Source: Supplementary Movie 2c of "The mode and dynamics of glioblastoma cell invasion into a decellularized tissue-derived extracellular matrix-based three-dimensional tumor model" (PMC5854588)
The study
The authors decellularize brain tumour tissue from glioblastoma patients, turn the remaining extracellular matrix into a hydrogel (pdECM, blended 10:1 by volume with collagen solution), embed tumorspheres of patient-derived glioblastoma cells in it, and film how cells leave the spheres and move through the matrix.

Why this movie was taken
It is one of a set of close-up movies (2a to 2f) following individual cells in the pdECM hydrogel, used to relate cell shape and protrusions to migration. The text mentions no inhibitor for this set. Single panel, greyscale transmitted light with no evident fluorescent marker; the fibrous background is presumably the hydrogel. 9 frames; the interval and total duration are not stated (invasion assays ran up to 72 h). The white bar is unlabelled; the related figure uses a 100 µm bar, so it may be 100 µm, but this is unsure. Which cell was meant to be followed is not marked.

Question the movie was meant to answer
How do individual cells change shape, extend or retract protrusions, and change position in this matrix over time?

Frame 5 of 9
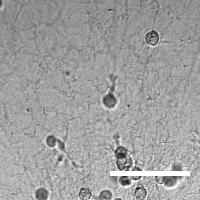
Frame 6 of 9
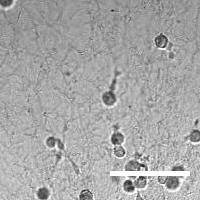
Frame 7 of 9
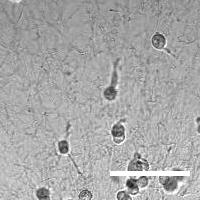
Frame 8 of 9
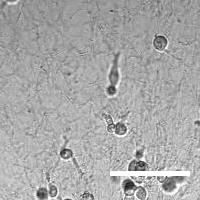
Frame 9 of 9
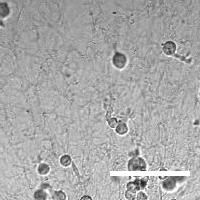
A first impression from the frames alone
Bulk passes through the process as an hourglass before the cell regroups in one jump. Seen: a thick process at frame 7 holds a spindle swelling joined by a neck to a small round rear at frame 8. At frame 9 a single round body lies close to where the process tip had been, and most of the process has been absorbed. Known: swelling and hourglass passage are described for glioma cells in brain tissue and in saltatory neuronal migration. Here the sequence occurs in a reconstituted matrix, so intact tissue may not be required. Inference: rear contraction and nuclear passage through a pore; neither nucleus nor pore is resolved.

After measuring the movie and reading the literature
Tumour cell pours through its arm, then rounds up
One glioblastoma cell in brain-derived gel moves most of its bulk through a narrow neck into its leading arm and then rounds up near the arm's tip, an hourglass sequence the source paper already pictures and draws.

Three tests this finding needs cannot be made here: a nuclear label, an image of the pore and an inhibitor of contraction. The finding therefore rests on the outline of one cell.

That outline does what the first reader described. In frame 6 the central cell is round with a thin process. In frame 7 the process thickens. In frame 8 a spindle 9-10 px wide lies ahead, joined by a 4-5 px neck to a rear ball 9-10 px wide. In frame 9 there is one round body, its front edge at the old process tip. The share of volume behind the neck falls from about 75-84% to 34-36% between frames 7 and 8. Total volume varies by 15-21%, depending on threshold, and never doubles, so two overlapping cells are unlikely. Two measurements pull the other way: summed darkness drops by about 30% into frame 9, and weaker width minima also occur in frames 6, 7 and 9. Darkness is not mass in transmitted light, so I still hold single-cell transfer at about 0.88.

The 'one jump' needs softening. The centroid advances 7.4, 8.4 and then 17.8 px over the last three steps, so transfer began by frame 7. The fibrous background changes more between frames 8 and 9 (correlation 0.47) than over any other single step. The last interval was probably longer, although a focus change could contribute.

In 0 of 5 other close-up movies does a cell show the full sequence; 2 of 5 show a necked outline. A second cell in this movie looks similar by eye in frames 5-7 but was not measured. My round-cell control for the width profile failed.

The paper already contains the event. Fig 5A, bottom row, tracks this very cell and prints the frame 8 shape. Its schematic draws an hourglass passage of what is presumably the nucleus. The text says only that some cells migrate continuously.

The behaviour is also known. PMC5293275 describes the Beadle 2008 series of a glioma cell in rat brain with a leading dilatation and then hourglass movement. PMC6627020 reports nuclear deformation and speed bursts in reconstituted collagen, so passage without intact tissue is not new for tumour cells in general.

What is left is a small mismatch in one cell: it is named 'continuous', yet its final step is fast. The finding is real, ordinary and already in the source paper.

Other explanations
1. Two overlapping cells (about 0.06). For: other cells in this field lie against each other; the rear ball is darker than the front (85.7 against 41.1 grey levels below background); summed darkness falls by about 30% into frame 9. Against: the front swelling grows out of this cell's own process, the volume estimate does not double, and nothing is left behind in frame 9.
2. Division or a shed fragment (about 0.02). Against: one body in frame 9.
3. Rear retraction of cytoplasm with the nucleus already ahead, so no nuclear squeezing (about 0.35). Not excluded.
4. Uneven sampling makes part of the jump (about 0.6). For: a check correlation, 55 min label. Against: a focus change could also lower the 8-9 correlation.

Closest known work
Nearest is the source itself, PMC5854588 (opened): same cell, same frames, with an hourglass schematic.
PMC5293275 (opened, passages): reprints and describes Beadle et al. 2008, in which a glioma cell in rat brain forms a leading dilatation, then the body moves by dumbbell or hourglass deformation, at 3-min intervals, with a deformed nucleus and slower movement under blebbistatin. Same: swelling ahead, neck, body transfer. Differs: brain tissue, labels. Beadle itself was searched for but not found.
PMC6627020 (opened, passages): HT1080 fibrosarcoma in reconstituted 3D collagen, nuclear deformation then recoil and a speed burst. Same: passage and fast rounding in reconstituted matrix. Differs: cell type, label.
PMC5532600 (not opened): abstract on leading-process dilation in migrating cortical neurons.
Left as new: only that the cell named 'continuous' ends with a fast step.

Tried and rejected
The first segmentation missed the cell in frames 1-3; seeds were corrected in a check. An automatic bar length in a check was wrong and replaced in a check. The width-profile comparison on round cells in 2f did not work as a negative control: those masks are ragged and give false dips (frame 10 runs 11, 6, 13, 10), so profiles from 2b, 2e and 2f are not used as counts. A second-cell overlap was tested by volume and is unlikely, though the darkness sum does not agree. Reading the review PMC13761464, measuring the second cell in 2c and opening the collagen movies could not be run: no calls were left.

